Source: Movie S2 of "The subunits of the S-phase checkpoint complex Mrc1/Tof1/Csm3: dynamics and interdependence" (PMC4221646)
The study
The authors work with budding yeast (S. cerevisiae) carrying GFP-tagged subunits of the Mrc1/Tof1/Csm3 complex, which acts at DNA replication forks and in the S-phase checkpoint. They examine where the subunits are in the cell, how they bind chromatin, and how cells behave during long exposure to hydroxyurea (HU), a drug that inhibits ribonucleotide reductase and so limits nucleotide supply.

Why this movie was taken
To follow single living cells during prolonged HU treatment. MRC1-GFP cells (BY4741 background) are filmed in 100 mM HU. Green is Mrc1-GFP, the only marker; there is no separate DNA or cell-outline marker, and total signal does not distinguish chromatin-bound from unbound protein. Single panel, spinning-disc confocal, 100X objective, 25°C; each frame is a maximum projection of 11 planes 0.5 µm apart, one every 5 min. The printed clock runs from 0 to 835 min; when HU was added relative to 0 is not stated. No scale bar is visible.

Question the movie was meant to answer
How do individual cells behave over many hours in HU, and where is Mrc1-GFP during that time?

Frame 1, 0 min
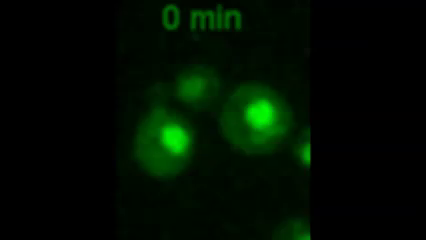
Mrc1 travels with the replication fork in budding yeast, linking the helicase to the leading-strand polymerase and, with Tof1 and Csm3, keeping unwinding and synthesis coupled. Hydroxyurea starves forks of dNTPs. In other work, Mrc1 at stalled forks is phosphorylated by Mec1 and helps activate Rad53, which stabilises forks, restrains late origins and raises dNTP production, while mitosis is held back. The movie asks whether this arrest lasts over many hours and whether Mrc1 stays in the nucleus.

At clock zero, the two large cells hold most of their Mrc1-GFP in one compact, rounded compartment each, almost certainly the nucleus. The weak signal filling the rest of each cell is probably cytoplasmic protein plus autofluorescence. One nucleus per cell argues that neither has visibly divided its nucleus. A smaller neighbour has a much dimmer concentration; it may be a young daughter in G1, since MRC1 expression is known to peak around S phase, or it may simply lie partly outside the imaged depth. The left large cell tapers toward a very faint extension that could be a bud, but without an outline marker this is uncertain. Strong nuclear Mrc1 does not by itself mark S phase: in the authors' companion movie without HU, a mother keeps a bright Mrc1-GFP nucleus from one mitosis to the next. Nor can it show that forks are stalled or that Mrc1 is on chromatin.

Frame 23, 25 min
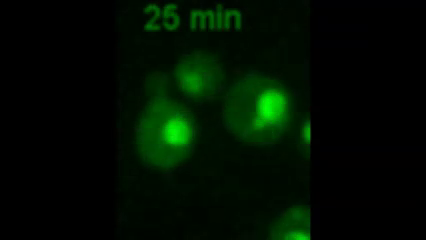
Both large cells keep Mrc1-GFP concentrated in a single nucleus, and neither segregates that nucleus in these 25 minutes. This fits a cell-cycle block in HU, but the interval is too short to distinguish arrest from ordinary S phase.

The left cell's faint extension is now a rounder, clearer lobe across a constriction, which strengthens the bud interpretation. It contains no concentrated Mrc1, so the nucleus remains in the mother. In other work, buds keep growing in HU because the checkpoint restrains mitosis without stopping growth.

The right cell's nucleus is restless. It lengthens and rounds up, and by 25 minutes lies nearer the cell edge. Dimmer arms beside it appear, vanish and return, so the current tail is a fluctuation rather than the start of division. Microtubule pulling may deform the nucleus; the arms could be nuclear-envelope or nucleolar extensions, or nucleus wrapped around a vacuole, flattened by projection.

The small cell shows no nuclear Mrc1 rise, giving no sign yet of S-phase entry.

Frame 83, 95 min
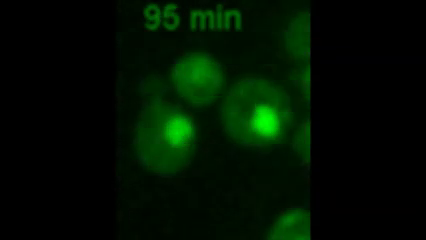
Both large cells have now gone 95 minutes on the clock without dividing their nuclei. That does not yet set them apart: in the authors' companion movie without HU, a mother keeps one nucleus for about two hours between successive anaphases. A checkpoint-held arrest remains possible but is not yet needed. Mrc1-GFP stays strongly nuclear throughout, so the cells retain their pool of the mediator, whether or not it sits at forks.

In the right cell, the nucleus drops its side arms, becomes more compact and swings through the cell interior toward a different part of the periphery. It remains one body, which confirms that the arms were not early anaphase; cytoplasmic microtubules probably move it. The left nucleus shifts only slightly and never enters the bud, whose faint lobe shows no clear growth.

The small cell behaves differently: its modest nuclear focus wanders but stays more than twice as bright as the rest of the cell until about 75 minutes, then loses much of that contrast by 95 while the whole cell looks brighter. A newborn daughter in the movie without HU also loses nuclear Mrc1 within an hour of mitosis, so a decline in G1 is plausible, though a change in depth could contribute. Nothing here suggests S-phase entry.

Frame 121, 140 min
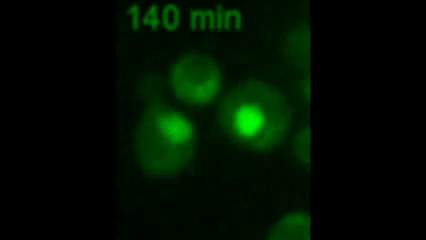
Both large cells remain undivided at 140 minutes, slightly longer than the roughly two hours between anaphases seen in the companion movie without HU. A delay is therefore becoming likely, though neither fork stalling nor checkpoint activity is measured directly. The right nucleus stays one strongly Mrc1-rich body as it drifts from near the cell edge toward the middle, lengthening and rounding on the way. This is nuclear positioning without segregation, probably driven by microtubules.

The left cell begins to differ. Its nuclear Mrc1-GFP dims over the interval while the right cell's stays bright, so uniform bleaching is an unlikely cause. As the peak falls, the nuclear signal covers a larger area and its total barely changes, so the nucleus has mostly spread out rather than lost Mrc1 by turnover. By 140 minutes it stretches toward the bud neck without entering the bud; a single such shape does not show anaphase.

In the small cell, a rounded Mrc1-poor region becomes clear, probably a vacuole, leaving the weak signal in a crescent along one side. There is still no strong nuclear accumulation to suggest S-phase entry.

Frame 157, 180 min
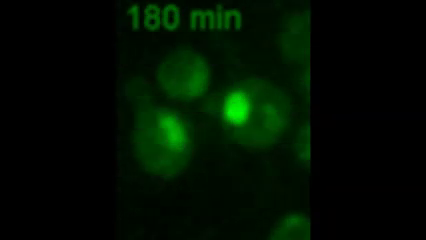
The right cell now appears to be budding, and its nucleus has moved to that site. After wandering near the cell middle, the Mrc1-rich nucleus shifts to the side facing the small cell by 165 minutes and stays there, while a faint outgrowth appears next to it and is a small lobe by 180. The small cell and the left cell's bud are displaced away from it, perhaps pushed by its growth. In yeast, cytoplasmic microtubules captured at the bud cortex bring the nucleus to the neck, and HU blocks neither budding nor this step. The nucleus remains single; the dim patch across the cell is too weak to be a sister nucleus.

Unless a bud was hidden, this cell's long undivided period therefore includes a pre-budding delay, not only S-phase arrest.

The left nucleus elongates toward its neck without crossing it. Its Mrc1 signal falls little further, which again argues against turnover. The small cell still shows no nuclear accumulation.

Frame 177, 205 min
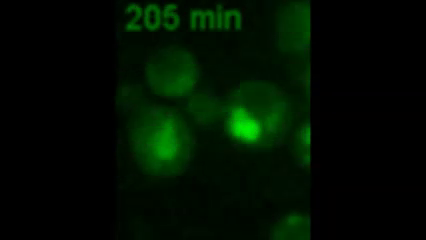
The right cell is clearly budding: its faint outgrowth swells steadily into a rounded lobe by 205 minutes, and the small cell is displaced further away. Growth and secretion toward the bud therefore continue in HU, while this bud receives no concentrated Mrc1.

The nucleus shifts back and forth beside the bud until about 200 minutes. It then moves away along the mother's edge and becomes bent and two-lobed within five minutes. Its lobes remain joined inside the mother, so this is not segregation. Its position at the neck is evidently not fixed. Changing microtubule pulls could explain the move, and the bend may come from pressing against a vacuole, since a rounded Mrc1-poor area now lies beside it. The dim patch across the cell persists without brightening, again unlike a sister nucleus.

The left nucleus also withdraws from its neck toward the cell middle, leaving a tapered end. Its earlier stretching was thus reversible, not the start of anaphase. The small cell still shows no nuclear Mrc1 accumulation.

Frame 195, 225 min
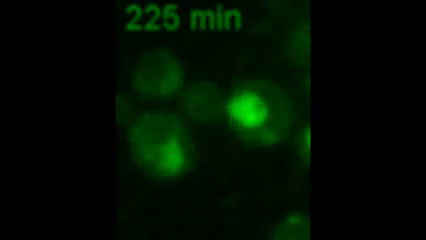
The right cell brings its nucleus back to the bud neck, and the way it returns suggests a pull. By 210 minutes the smaller nuclear lobe has narrowed into a finger pointing toward the neck. It then thickens as the rest follows, and by 225 minutes the nucleus is one rounded body beside the neck. Cytoplasmic microtubules, pulling through the spindle pole body embedded in the nuclear envelope, would produce this order. That makes traction a better explanation for the earlier bend than vacuole pressure alone, though neither is labelled. No Mrc1-rich material crosses the neck, so this is positioning without segregation. The bud meanwhile enlarges, so growth continues while nuclear division does not.

The dim patch slides along the mother's edge without brightening, still unlike a sister nucleus.

The left nucleus broadens, then gathers against the mother's far side, away from its bud. Its Mrc1-GFP remains nuclear-enriched. The small cell still shows no nuclear Mrc1 rise.

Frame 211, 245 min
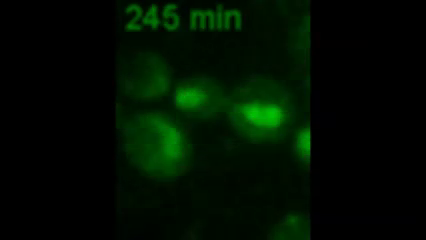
The right cell now segregates its nucleus into the bud, almost certainly by anaphase. A narrow tip reaches into the neck by 230 minutes and holds there at 235. The nucleus then stretches through the neck by 240, and by 245 forms two Mrc1-rich bodies: the bud's already lies near its far end, while the mother's is still elongated and tapers back toward the neck. The speed and outward movement fit spindle elongation, unlike the earlier reversible excursions. Mrc1-GFP stays compartmentalised, as expected for yeast's closed mitosis; the bud's body is smaller and dimmer.

This cell therefore divides its nucleus in HU, roughly 65 to 70 minutes after its bud appeared. A cell in the companion movie without HU takes about 50 minutes, so this last stretch is only modestly longer, and much of the cell's wait came before visible budding. It may have finished replication slowly or escaped the checkpoint with incomplete DNA, which Mrc1 alone cannot distinguish.

The left nucleus spreads into a crescent along the mother's edge, probably around a vacuole, and remains undivided. The small cell still lacks a nuclear focus.

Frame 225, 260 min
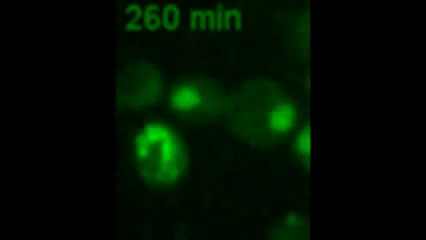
The right cell completes nuclear separation. By 250 minutes the mother's nucleus has compacted and moved to the edge far from the neck, and by 260 mother and bud each hold a rounded Mrc1-rich body of similar brightness. This supports my anaphase reading: spindle elongation pushes the two nuclei apart, and Mrc1 is retained in both. Cytokinesis is not resolved, and the split does not show that the DNA was fully replicated.

The left cell changes abruptly. Its crescent first blurs into a broad, dim patch by 255 minutes. Five minutes later the cell has begun to shrink, losing nearly a tenth of its visible area, and fills with a bright, irregular horseshoe around a dark, probably vacuolar space. New Mrc1-GFP could hardly be made and fluoresce so quickly, and its neighbours do not brighten. Sudden death is the likeliest explanation, with turgor loss, crowded contents and increased autofluorescence. This signal should therefore not be read as nuclear Mrc1.

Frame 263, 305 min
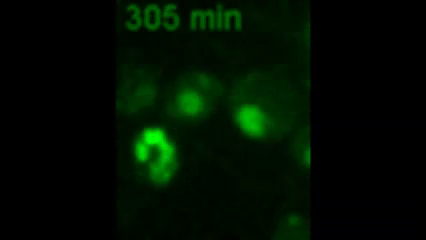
The dividing pair now appears to leave mitosis. Each nucleus gives up its far-pole position: the mother's slides along the cell edge by 275 minutes and reaches the side facing its daughter by 305, while the daughter's drifts inward. Spindle disassembly would free the nuclei to move this way, though the spindle is not labelled. The faint cytoplasmic bridge, still visible at 265 minutes, fades and leaves a dark gap by 305. This suggests cytokinesis and separation, although without an outline marker the cells could still be attached.

Both nuclei remain Mrc1-rich, but the daughter's is now dimmer. A G1 decline in Mrc1 is possible, as is a depth change; the mother's dips at 285 minutes and recovers, so brightness is an unreliable cell-cycle readout here. Neither cell shows a clear new bud.

The left cell undergoes most of its collapse now: it loses almost another fifth of its visible area by 270 minutes, then keeps its size and bright horseshoe almost fixed while neighbouring nuclei move. Rapid shrinkage without recovery fits lost turgor and strengthens the case for death. The small cell still lacks a nuclear focus.

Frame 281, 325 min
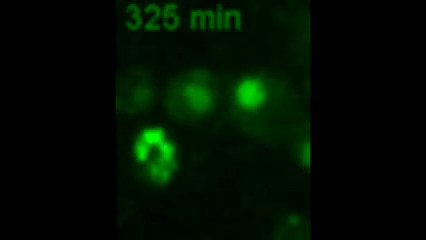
The former mother and daughter now differ more in their Mrc1 pools. The daughter's nucleus dims further and loses contrast with its cytoplasm, most clearly from 315 minutes, while the mother's stays bright and becomes compact and round. In other work, newborn yeast daughters spend longer in G1 than their mothers, when Mrc1 expression is low. The daughter may therefore be running down its inherited Mrc1, with the mother closer to its next S phase. A nucleus lying deeper or spread out would also look dimmer, so this remains tentative.

The mother's nucleus slides along the side facing its daughter, in an early jump by 310 minutes and a smaller shift by 325. Microtubule capture near the old division site could hold it there; haploid yeast usually bud next to that site, but no new bud is visible. The dark gap between the cells persists, which fits completed division.

The left cell's horseshoe remains fixed, as expected if it is dead. The small cell shows only a weak, fluctuating patch.

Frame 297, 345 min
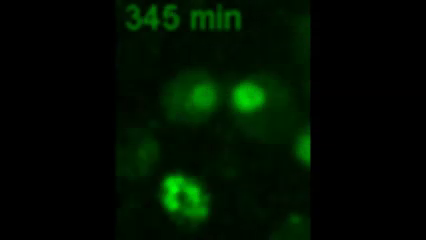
The mother and daughter now both hold their nuclei on the sides facing each other, a symmetry that fits microtubule attachment near the old division site. The daughter's nucleus becomes more compact by 330 minutes and reaches that side by 340; the mother's slips along its edge at 335, then returns. BY4741 is haploid and usually buds beside its last division site, so this may be early orientation for budding, but no bud is visible. The daughter's nucleus is again distinct from its cytoplasm, so part of its earlier fading was probably shape or depth, although it stays dimmer than the mother's.

The presumed dead cell is turned and carried away from the pair, mostly between 340 and 345 minutes, keeping its horseshoe largely intact. The small cell appears to move into its former place, while the pair barely shifts, which argues against stage drift. Neighbour growth may have built up pressure until weak contacts slipped, so this is probably passive displacement, not recovery.

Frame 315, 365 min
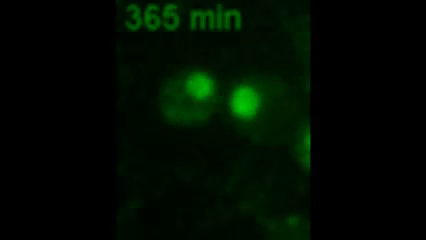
The daughter rebuilds strong nuclear Mrc1-GFP contrast about two hours after anaphase. Its nucleus stays dim until 355 minutes, then brightens and, by 365, becomes compact and nearly matches its mother's, while its cytoplasm does not brighten. This suggests the daughter is nearing a new S phase, when MRC1 expression is known to rise, though rounding or a depth change could add to it. Its nucleus also slides along the mother-facing side, beside a clearer Mrc1-poor area, probably the vacuole. The mother's nucleus stays bright and shifts only slightly. Neither cell shows a bud, so Mrc1 is the only hint of cell-cycle progress.

The presumed dead cell jumps close to the pair at 350, is far away by 355 and gone by 365. At 350 it shows a dimmer attached lobe, perhaps its bud. Two Mrc1-rich nuclei also come into view only at 350. These large jumps while the pair stays put suggest loose cells carried by flow, a better explanation than my earlier growth-pressure idea. I can no longer follow the small cell with confidence.

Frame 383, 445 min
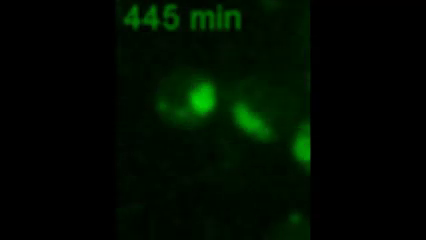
The mother's nucleus loses its round form and drapes along the cell edge without dividing. It broadens by 390 minutes, sends an arm away from the daughter by 405, then folds back and shifts along the periphery, ending as a single curved rod by 445. A nucleus squeezed between an expanding vacuole and the cortex would take this shape; microtubule pulling could add to it. It lies within the mother's faint cytoplasm, with no Mrc1-rich partner, so this is not anaphase. Its Mrc1-GFP dims from about 420 minutes, through spreading, depth or real loss. The now-dead cell also formed a crescent, but that does not predict death here.

The daughter's nucleus stays compact and becomes the brighter one as it slides along the mother-facing side. Faint cytoplasmic spots by its far edge are unidentified.

Neither cell has divided again or visibly budded 200 minutes after anaphase, suggesting another delay. The daughter's Mrc1 rise therefore did not lead promptly to budding, weakening my reading of imminent S phase.

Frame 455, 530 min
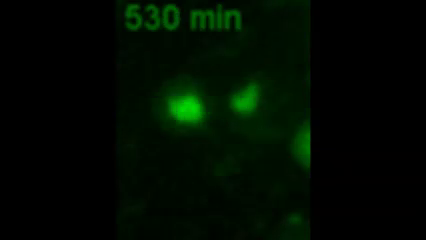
Neither cell divides its nucleus again or shows a clear bud by 285 minutes after anaphase, so the second delay in HU deepens. A block before budding and an S-phase arrest with a hidden bud remain hard to separate.

The mother's nuclear Mrc1-GFP nearly vanishes at 470 minutes, leaving a faint cell body with one dim patch, and is back by 485 as a two-lobed rod. Her cytoplasm does not brighten, as bulk nuclear release would predict, and degrading, remaking and maturing this much GFP so quickly is implausible. The nucleus probably moved briefly beyond the imaged depth, which makes depth a likelier cause of her earlier dimming too. By 500 it is sharply bent; by 515 its arm points the opposite way, and by 530 it is shorter. The lobes stay joined, so this is deformation rather than anaphase, consistent with microtubule pulls or vacuole pressure.

The daughter's nucleus remains strongly Mrc1-rich, broadens at 515 and moves inward by 530. Her faint cytoplasmic spots do not persist.

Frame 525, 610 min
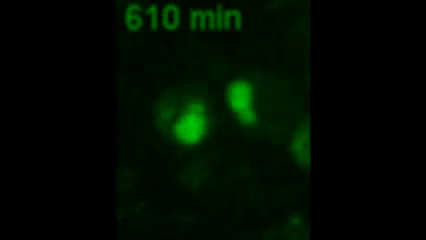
Both cells stay undivided 365 minutes after anaphase, yet keep their Mrc1-GFP nuclear, so the long delay in HU comes without visible loss of the mediator's nuclear pool. The mother's nucleus rounds up by 540 minutes, then stretches into a rod along her daughter-facing edge and bends by 595. At 610 it is brighter and thicker, with a short tail. This recovery again favours shape or depth over Mrc1 loss as the cause of her dimming.

The daughter's nucleus slides toward the mother-facing side and looks broader but less intense by 595, so its Mrc1 may simply be spread over a larger area. By 610 it has shifted along the cell edge, trailing a narrower lobe. The mother's nucleus moves the opposite way while both cell bodies stay almost still, which excludes stage drift; microtubule pulling is likely. Both nuclei's lobes remain joined inside their cells, so neither is in clear anaphase.

The daughter may now carry a bud. A very faint lobe persists below the junction of the two cells from about 535 to 595 minutes, and by 610 lies directly against the daughter, on the side to which her nucleus has just moved. Such paired movement fits a bud and the nucleus drawn to its neck better than loose debris, though the outline is barely above background. Her far-side spots, which I said did not persist, recur from 555 minutes, still too dim for a second nucleus.

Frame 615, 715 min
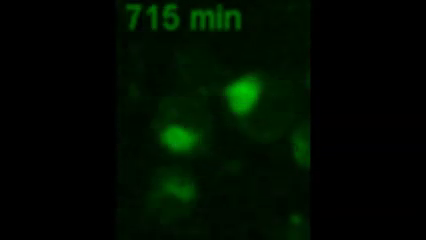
The daughter divides her own nucleus, about 445 minutes after the anaphase that produced her. Her faint bud persists, with the nucleus beside it by 660. By 665 a small Mrc1-rich lobe lies just across the neck, and it stays there to 680 while the main nucleus remains in the mother. Anaphase then follows quickly: the main nucleus withdraws from the neck at 685, and by 690 it sits at the far side of its cell, joined by a long, thin Mrc1-containing bridge to a small body deep in the bud. The bridge fades at 695 and is gone by 700. This is the stretched shape expected of a closed mitosis, in which the nuclear envelope stays intact and the spindle pulls the nucleus into a dumbbell. By 705 the main nucleus is back at the bud side, as its mother's did after mitosis.

The bud's body stays much dimmer, unlike the near-equal split before. Unequal nuclear division, possibly with incompletely replicated DNA, could explain this, but so could depth.

The mother's nucleus bends at 645, becomes compact by 700 and remains single. A very faint lobe, probably a bud, emerges beside it from about 640 and persists. Cells therefore leave the HU delay individually, with Mrc1 still nuclear.

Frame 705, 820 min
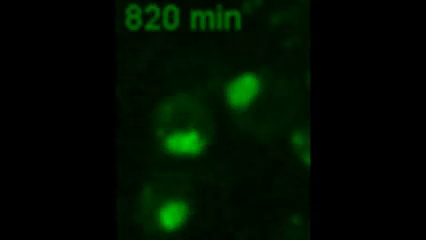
The daughter's division now looks successful: the nucleus its bud received becomes a compact, rounded Mrc1-rich body by 730 minutes. This weakens my earlier suggestion of unequal nuclear division, since its faint, spread shape at 715 may have been partly deformation or depth. Its Mrc1-GFP stays modest until about 785, then strengthens until by 820 it matches the other nuclei, while its cytoplasm stays faint. That is roughly two hours after mitosis, the lag its parent showed and close to that of a newborn cell in the movie without HU, so HU does not obviously slow this restocking. It may mark the approach to S phase. Depth could contribute, and the parent's rise did not lead promptly to budding.

The daughter's own nucleus brightens by 740, stays on the side facing its bud, and flattens into a rod along that edge by 800, probably against a vacuole. It does not divide again.

The mother's nucleus remains single, 575 minutes after its anaphase, but it appears to be reaching into her bud. From 735 minutes a thin Mrc1-containing streak repeatedly extends from its edge into the faint lobe beside it, clearest at 745, 765, 785 and 795, shrinking or fading in between. In the authors' Rad53-GFP movie in HU, nuclei send similar thin extensions into buds while their bulk stays in the mother. Nuclear envelope extensions that cross the neck are also known from cells arrested before anaphase (PMC9375157). The extension is not segregation.

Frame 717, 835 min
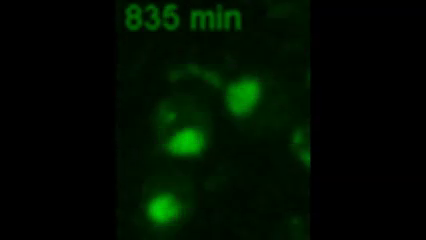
The mother's nucleus sends its longest extension yet into what is very probably her bud. A short Mrc1-containing spur reappears beside her nucleus at 825 minutes, brightens by 830 and becomes a thin, curved band by 835, longer than the nucleus is wide. It runs from the nucleus through the faint lobe outside her own cytoplasm. Nuclei in the Rad53-GFP movie in HU make the same shape along the edge of a bud, and in arrested cells nuclear extensions that cross the neck can wrap around the vacuole in the bud (PMC9375157). Cytoplasmic microtubules may pull it out. A bud's own cytoplasm squeezed beside a vacuole would look similar but explains its repeated growth and retraction less well. Her main nucleus briefly becomes triangular, then rounds up, without segregating.

The daughter's nucleus rounds up from its rod shape and moves slightly inward by 830, then broadens again, so the flattening was reversible. The youngest cell's nucleus stays bright and shifts along its edge by 835, probably pulled by microtubules. Neither divides.

The movie thus ends with Mrc1-GFP still nuclear in all three relatives. Prolonged HU has brought long, unequal delays, two divisions in this lineage and one probable death nearby, rather than one uniform arrest.

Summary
Mrc1 couples helicase to polymerase at replication forks and, when HU starves forks of dNTPs, helps activate the checkpoint that holds back mitosis. Here, cells responded individually, with Mrc1-GFP concentrated in almost every nucleus that could be read.

The right founder kept one wandering nucleus for over 200 minutes. Its bud became visible by 180, its nucleus reached the neck, probably pulled by microtubules, and anaphase at 240–250 put Mrc1-rich bodies in mother and bud. A dark gap separated the cells by 305. Because much of its wait preceded visible budding, this was not simply sustained S-phase arrest.

The left founder, probably already budded, never divided its nucleus. It filled with irregular signal at 260 and collapsed by 270, probably dying.

The daughter divided at 685–700, when a thin Mrc1-containing bridge briefly joined its two nuclei, and its bud's nucleus brightened by 820. The mother's nucleus stayed single to 835, but from 735 it repeatedly sent a thin extension into a faint lobe that is probably her bud. Nuclei repeatedly bent and recovered, so shape alone did not signal mitosis.

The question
The movie answers this partly. HU did not impose one uniform outcome: the right founder divided after a long delay (205, then 240–305), its daughter divided much later (665–700), the mother stayed undivided afterwards, and the left founder probably died (255–305).

Mrc1-GFP is clearest in the nucleus at 0, 205, 305, 530 and 835, and both nuclei receive it at anaphase (245–260). The dead cell's signal cannot be assigned to Mrc1. The small cell showed modest nuclear enrichment until about 75 minutes, then lost most of it.

With few cells, unknown HU timing, no untreated cells in the same field and no DNA, chromatin or checkpoint marker, the movie cannot show stalled forks, complete replication or chromatin-bound Mrc1. The companion movie without HU gives only a small reference: one mother went about two hours between anaphases, with bright nuclear Mrc1 throughout.

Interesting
1. Newborn nuclei regained strong Mrc1-GFP about two hours after mitosis in two generations (by 365 and 820). A newborn cell without HU took about as long, so HU delays division far more than it delays this rise. The rise could mark preparation for S phase, although the first preceded division by over five hours. Confidence is low to moderate because depth affects brightness. Test: total nuclear volume imaging with a constant nuclear reference, Whi5 for G1 exit and a replication reporter.

2. The mother stayed undivided for 590 minutes after anaphase, while her daughter divided after about 445, although daughters usually cycle more slowly. The mother was probably budded for much of the last three hours, with her nucleus reaching into the bud without segregating, as in the Rad53-GFP movie in HU. She may therefore have been held before anaphase rather than before budding. Mothers might retain damage, or this may be chance. The difference is fairly clear in this pair; its cause is unknown. Test: track many pairs with Whi5, Rad52 foci, spindle and nuclear-envelope markers and a bud-neck marker, with and without HU.

3. The left founder's nucleus formed a crescent (245) before the cell's contents changed at 260 and it lost about a quarter of its visible area between 255 and 270. Vacuole failure or membrane rupture could explain this. Death is likely; its mechanism and link to HU are guesses. Test: propidium iodide, vacuole and oxidative-stress reporters, with untreated controls.

